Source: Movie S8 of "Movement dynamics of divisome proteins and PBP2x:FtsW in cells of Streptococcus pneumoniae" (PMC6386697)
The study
The authors tag cell division and peptidoglycan synthesis proteins in the ovoid bacterium S. pneumoniae (unencapsulated D39 background) and film live cells by total internal reflection fluorescence microscopy (TIRFm), which illuminates only a 100-150 nm slice, to compare how the proteins behave.

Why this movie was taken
MapZ is a membrane protein with a domain that binds peptidoglycan and a part that can bind FtsZ, and it forms rings in dividing cells. Cells express GFP-MapZ; grey level is GFP fluorescence. One panel shows a group of cells without a bright-field outline. No drug treatment is mentioned. The printed clock runs from 0 to 180 s, with 181 frames, about 1 s apart. A scale bar is drawn, but its length is not given in the available text.

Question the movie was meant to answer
Where is GFP-MapZ in dividing cells, and does its signal within the rings change or move over three minutes?

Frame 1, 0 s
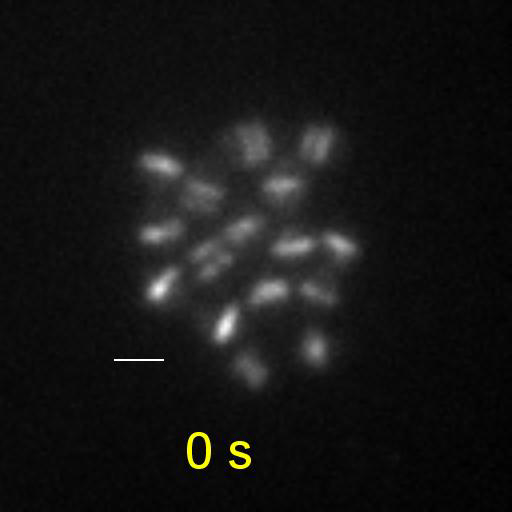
These pneumococci mark their future division sites with MapZ, a membrane-spanning protein whose outer domain grips peptidoglycan while its cytoplasmic part can bind FtsZ. In earlier work on this species, MapZ rings form at midcell, then split and separate as new wall is inserted between them, each ending at a daughter's equator, while a third MapZ ring stays at the septum [PMC4931243]. Some treadmilling FtsZ travels with the outgoing MapZ rings from early in division, and more arrives later [PMC8687745]. The movie therefore asks whether MapZ itself travels around its ring or stays with the wall it binds.

At the start, GFP-MapZ is concentrated in short bands across the cluster, with little signal between them, so most detectable protein is already assembled at ring sites. Each band is probably the arc of a ring lying against the coverslip, since TIRF excites only that thin slice. Several are single bars, while a close parallel pair near the cluster's centre and the broader, faintly doubled patches at its upper edge fit rings that have begun to separate, though without cell outlines neighbouring cells could explain some pairs. Brightness differs between bands and along some of them, through protein amount, ring tilt or contact with the glass. One frame cannot tell whether those uneven patches move.

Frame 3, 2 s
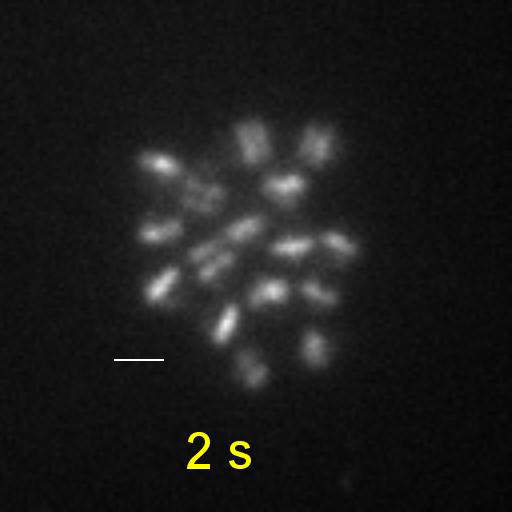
The MapZ rings hold their places over these two seconds: every band keeps its position and orientation, and none appears or disappears. That fits a protein held at the ring site, probably by its grip on peptidoglycan, but the interval is too short to test this. Even FtsZ, whose filaments treadmill at tens of nanometres per second in bacteria, would advance less than the optical blur.

Within the rings, the GFP-MapZ signal is less steady. The bright end of the band at the cluster's lower left evens out along its length, while the broad, dim patch near the upper left breaks into different specks each second. These changes have no consistent direction, so they do not show MapZ travelling around the ring. Photon noise could produce them, as could local MapZ mobility or slight ring movement in the thin excitation layer. The doubling in the upper patches also varies, making it weaker evidence for separating rings than the central pair, which is clear again now.

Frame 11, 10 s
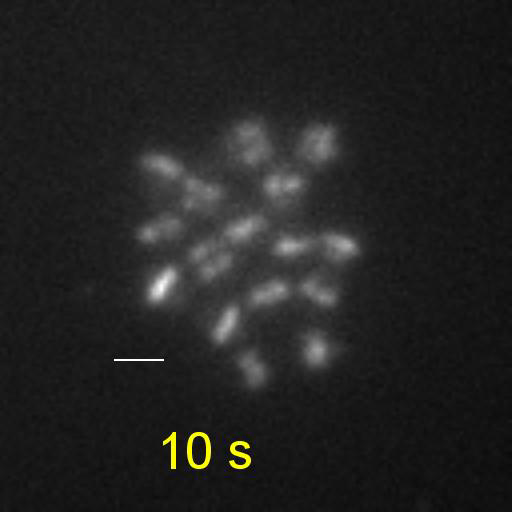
The MapZ rings stay anchored: after ten seconds every band still sits at its original site and angle, and the close central pair has not visibly spread. At about 30 nm per second, the FtsZ treadmilling speed measured in this species [PMC12214887], a patch would by now have moved roughly the width of the optical blur, so steady travel should be starting to show. Instead, brightness rises and falls within fixed bands. The lower-left MapZ ring dims and then brightens again, and one ring below the upper patches resolves into two spots only at the end. I see no patch progressing along an arc, so local rearrangement, small changes in contact with the glass or noise remain possible.

The left of the two upper-edge patches looks hollow around 5–6 s, so a tilted ring is as plausible there as two separating rings. Many bands look dimmer against a lighter background, probably bleaching with display rescaling rather than MapZ leaving.

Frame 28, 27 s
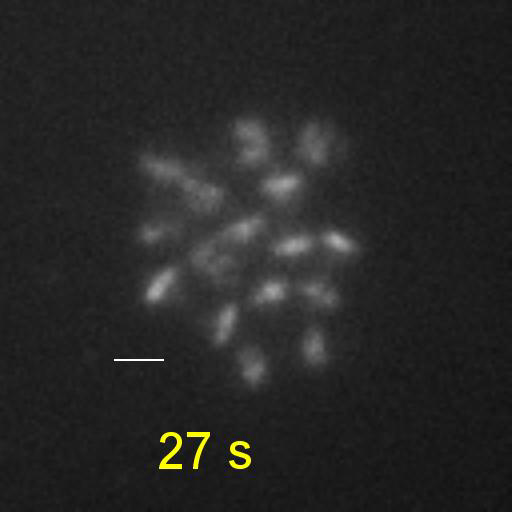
The MapZ rings remain fixed in place for another 17 seconds, while the signal within individual rings rises and falls. At about 30 nm per second, the speed of FtsZ treadmilling in this species [PMC12214887], a patch would cover roughly half a micrometre, enough to cross much of a visible arc, yet I can follow none doing so. This favours MapZ held on wall or septal material over steady circulation.

The ring at the lower right of the cluster brightens by 18–21 s and fades by 24–27 s, while its left-hand neighbour weakens, then regains a bright spot. A rise sustained over several seconds is unlikely to be photon noise alone, and bleaching cannot cause it. Local MapZ rearrangement or slight cell rocking in the thin excitation slice could.

The two spots below the upper patches have merged into one bar, so that brief doubling is not evidence of separating rings. The central pair is poorly resolved in single frames, but averaged over this interval it is still two parallel bands, about 0.4 µm apart if the scale bar is 1 µm. It is therefore a real pair, either two MapZ rings of one dividing cell or rings of neighbours. The overall dimming still fits bleaching.

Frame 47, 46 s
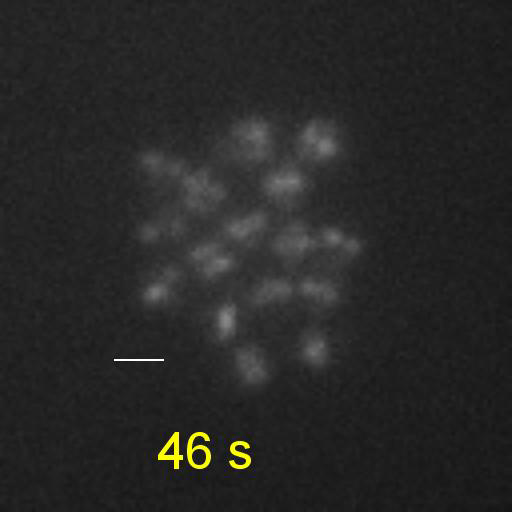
The MapZ rings are still at their original sites after 46 seconds, long enough for a patch moving at typical FtsZ speed to cover more than a micrometre, probably beyond the visible arc. No bright patch can be followed from one end of a ring to the other, which strengthens the case that MapZ is held in place, probably by its grip on peptidoglycan, rather than circulating.

The signal within rings keeps changing without direction. The lower-left ring concentrates into a bright spot by 36–40 s, elongates again, then falls sharply by 46 s to a dim spot near its outer end. The ring to its lower right splits into two spots at 30 s but is one bar again soon after. Part of the lower-left ring's fall is shared: on average the rings lose about a third of their signal between 36 and 46 s after ten nearly level seconds, a step that suggests focus or illumination on top of bleaching. That ring drops by almost half relative to the others as well, and slight rocking in the thin excitation layer or local MapZ rearrangement could explain this extra loss. Most rings are now dimmer and more speckled, so fine patches deserve less weight.

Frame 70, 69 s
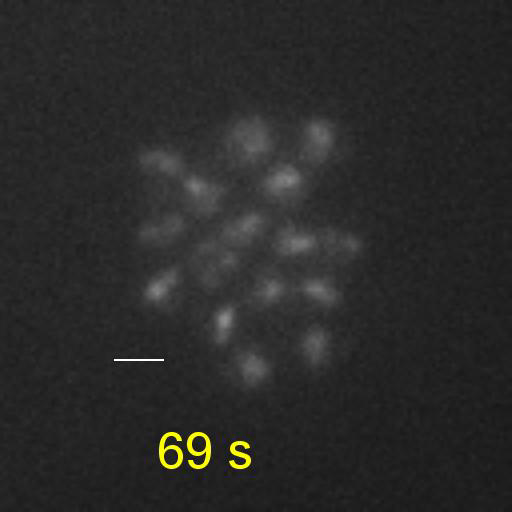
The MapZ rings keep their sites and angles through 69 s, and several regain signal they had lost, so the earlier dips were not lasting loss of MapZ from the ring. The lower-left ring, reduced to a spot at its outer end at 46 s, is a full-length bar again by 58 s and stays so. The ring at the cluster's right edge is bright from 50 to 65 s and then fades, while the one below it dims at 65 s and recovers by 69 s.

Bleaching cannot restore fluorescence, and neighbouring rings changing out of step argues against focus drift alone, though a brief shared brightening at 58 s may be focus or illumination. Probably each cell rocks slightly in the thin excitation layer, or MapZ shifts locally around its ring, bringing in unbleached protein from outside the slice. Such shifts still show no consistent direction. The central pair is diffuse in many frames but shows two bands at 61 s, and on average over the interval it remains about 0.4 µm apart, so it has not measurably widened.

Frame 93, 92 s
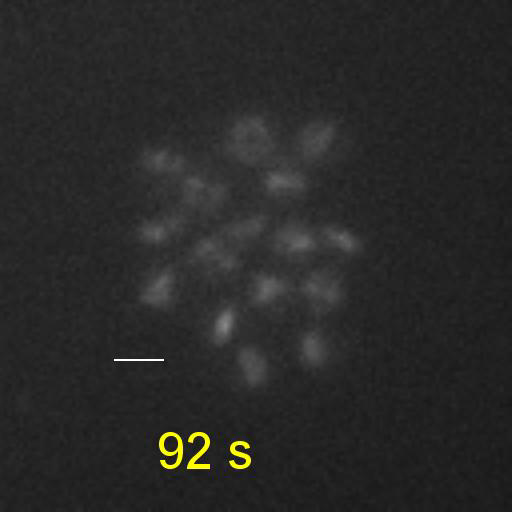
The MapZ rings stay at their sites through 92 s, but one at the cluster's lower right shows how far the signal can swing without lasting loss. It is bright at 84 s, almost gone at 88 s and back in the same place at 92 s, while its neighbours remain visible. A wall-binding protein is unlikely to leave and rebuild a ring that quickly, so the cell probably tipped or lifted slightly out of the thin excitation layer and settled again. That strengthens cell rocking as a source of the earlier flicker, though smaller shifts of MapZ within a ring are still possible.

The left patch at the upper edge looks hollow again at 92 s, but averaged over the interval it is two unequal lobes side by side. A single hollow frame therefore cannot tell one tilted ring from two close rings. The right-edge ring sharpens into a bright bar by 88 s, while others turn diffuse. None of these changes shows a patch travelling along a ring.

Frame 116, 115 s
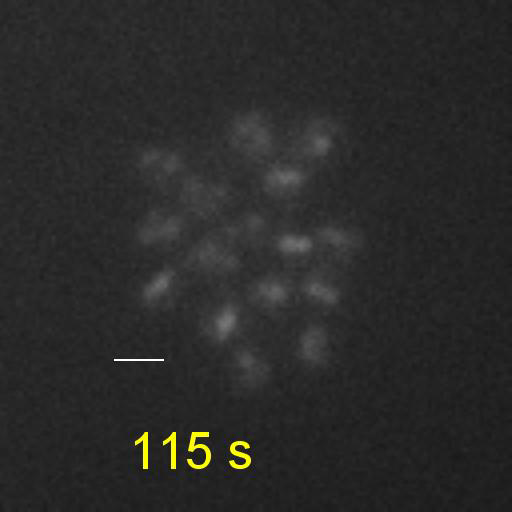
The MapZ rings still mark the same sites and angles at 115 s, with no patch progressing along any arc. The central pair, averaged over this interval, is still about 0.4 µm apart, as at the start. This does not rule out separation: pairs of nascent FtsZ rings in the same study's FtsZ movie widen by only about 0.03–0.1 µm in two minutes, and the slowest of those would escape detection here.

The signal again falls and recovers in place, out of step between neighbours. The lower-left ring is a sharp bar at 96 and 104 s, faint at 107–111 s, then a bar again at 115 s. The ring to its lower right dims at 100 s and regains brightness by 115 s, while the lowest ring contracts to a compact spot at 107 s and spreads again. Rings often look broader when dim, as expected if they shift slightly relative to the glass and focus, though local MapZ rearrangement is not excluded.

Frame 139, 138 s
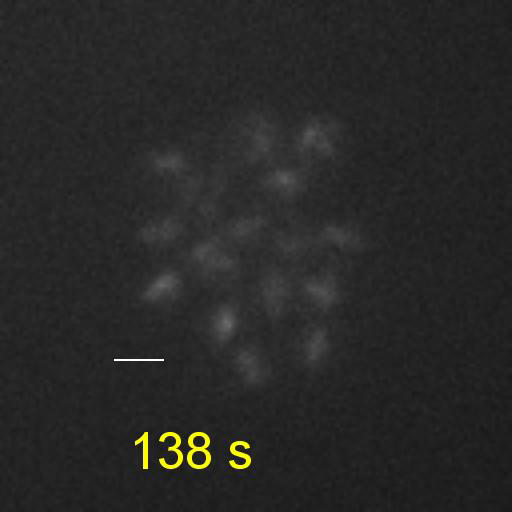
The MapZ rings still hold their sites at 138 s, and their signal keeps falling and returning in place on top of a slow overall decline that fits bleaching. The bar right of centre weakens after 115 s and is diffuse at 134 s, reappears at 135 s, then is faint again at 138 s. The ring below it is a compact spot at 137 s and spread across its former long axis one second later. Losses that reverse within a second or two are not MapZ leaving the wall; slight tilting or lifting of these cells could explain them.

Other rings also recover in place. The lower-left ring nearly fades at 119 s and is a clear bar again at 138 s, while the lower-right ring brightens at 119 s, dims at 123 s and brightens again at 134 s. No patch advances along an arc between these swings. That argues against travelling clusters, but an evenly labelled ring could hide the movement of individual MapZ molecules, so it does not prove each one is immobile.

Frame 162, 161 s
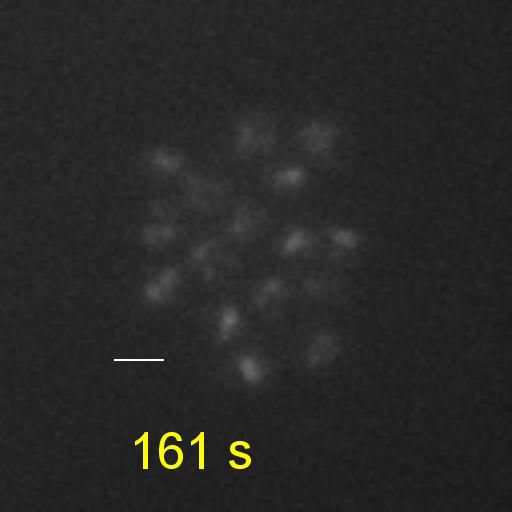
The MapZ rings keep their sites through 161 s. The ring right of centre, a diffuse patch at 138 s, is detectable again from 142 s and a bright, compact bar at 161 s; the ring below it regains its original slant from 142 s, though it stays dim. MapZ had probably stayed in place in both while the cells shifted within the thin excitation layer.

Other rings change out of step. The lowest brightens at 142 s, weakens, then becomes a bright spot between 157 and 161 s, while the lower-right ring broadens and dims, its long axis now turned by about 20° from its starting direction, which suggests that this cell has tilted or rotated. Compact when bright and broad when dim again suits rocking, though local MapZ rearrangement could contribute. The lower-left ring shows two spots at 161 s but was a continuous bar at 157 s, so this is not evidence of separation or directed movement.

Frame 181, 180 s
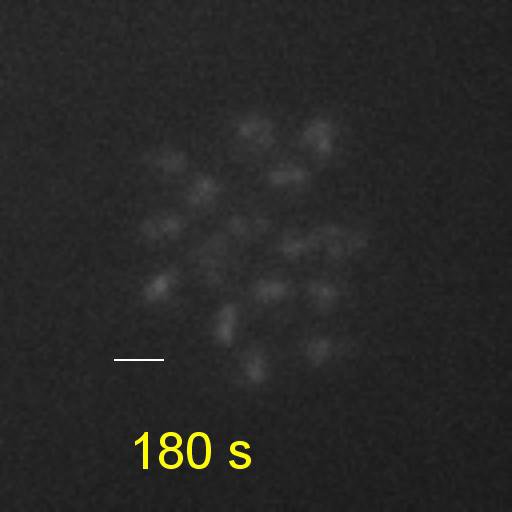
The MapZ rings end the three minutes within about 0.15 µm of where they began, much of that a shared drift, with no bright patch having moved along any arc. At the FtsZ treadmilling speed of this species, about 30 nm per second [PMC12214887], a patch would have covered several micrometres, more than a full turn of a pneumococcal ring. FtsZ in the same study's TIRF movie does show patches sliding along some rings, whereas MapZ brightness here flickers in place. Attachment to peptidoglycan probably holds the rings; exchange of individual molecules would be invisible here.

The flicker continues to the end. The ring above the lowest one is bright at 161 s, diffuse by 170–174 s and a clear bar again at 180 s, while an inner ring toward the upper left sharpens as its outer neighbour fades. The two adjacent rings at the right are both bright at 161 s and both weak at 164 s, but at 163 s one is bright while the other is faint. Over the whole movie their swings match no better than chance allows, so they give no good sign of joined cells rocking together. The overall dimming still fits bleaching.

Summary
MapZ spans the pneumococcal membrane, with an outer domain that binds peptidoglycan and an inner part that can bind FtsZ. Earlier work in this species shows that its rings mark the equators where daughter cells will later divide. In this movie, GFP-MapZ is already concentrated in short bands at 0 s, probably the arcs of rings lying against the coverslip, with little signal between them. The bands stay within about 0.15 µm of their sites for 180 s (if the scale bar is 1 µm), most keep their angles, and no bright patch can be followed along any arc. Signal within individual rings repeatedly falls and recovers within a few seconds, mostly out of step with neighbours: the lower-left ring shrinks to a spot at 46 s, is a full bar by 58 s, nearly fades at 119 s and is clear again at 138 s. These swings probably come from cells rocking in the thin excitation slice, with local MapZ rearrangement possible. Overall signal declines, fitting bleaching. Ring assembly was not seen, and the one clearly resolved pair did not measurably widen.

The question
The movie answers this partly. GFP-MapZ sits in bands that fit division-site rings (0 s), though without cell outlines I cannot assign each to an equator or septum. The rings do not travel: the same sites are occupied at 0, 27, 69, 138 and 180 s. The signal within them does change, but without consistent direction. At the FtsZ speed measured in this species, about 30 nm per second [PMC12214887], a patch should have crossed an arc within a minute, and none did. The same study's FtsZ movie shows patches sliding along some rings, and the same analysis of MapZ finds only flicker in place. This argues against MapZ clusters circulating that way and agrees with reports that the MapZ ring is a stable structure in streptococci [PMC8687745]. On its own it does not show that single molecules are immobile, because an evenly labelled ring hides exchange, and late frames are too dim for fine patches.

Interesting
1. Rings fade and return in place within seconds, as one does at the lower right (84–92 s) and the bar right of centre does at 134–138 s. Cell rocking is likely; local MapZ rearrangement is less so. Bright DivIVA bands in another TIRF movie of this study also flicker over a second or so, which fits a cause not specific to MapZ. A second, evenly distributed membrane marker imaged alongside would flicker too if cells rock, as would rings in fixed but loosely held cells.

2. The central pair, often blurred in single frames, is two parallel bands about 0.4 µm apart in averages from 0 to about 160 s. Pairs of nascent FtsZ rings in the same study's FtsZ movie widen by about 0.04–0.16 µm in three minutes, so this pair may be separating slowly, or may belong to neighbouring cells. Cell outlines and a longer, dimmer-lit recording would tell these apart.

3. The lower-left ring is among the brightest when averaged over the start and the end, despite deep dips around 46–57 and 119 s, while the central pair stays among the dimmest. It may hold more MapZ, touch the glass more closely or receive unbleached protein. I cannot choose between these. Bleaching half of a ring and watching for recovery would test exchange, and three-dimensional imaging would compare MapZ amounts.

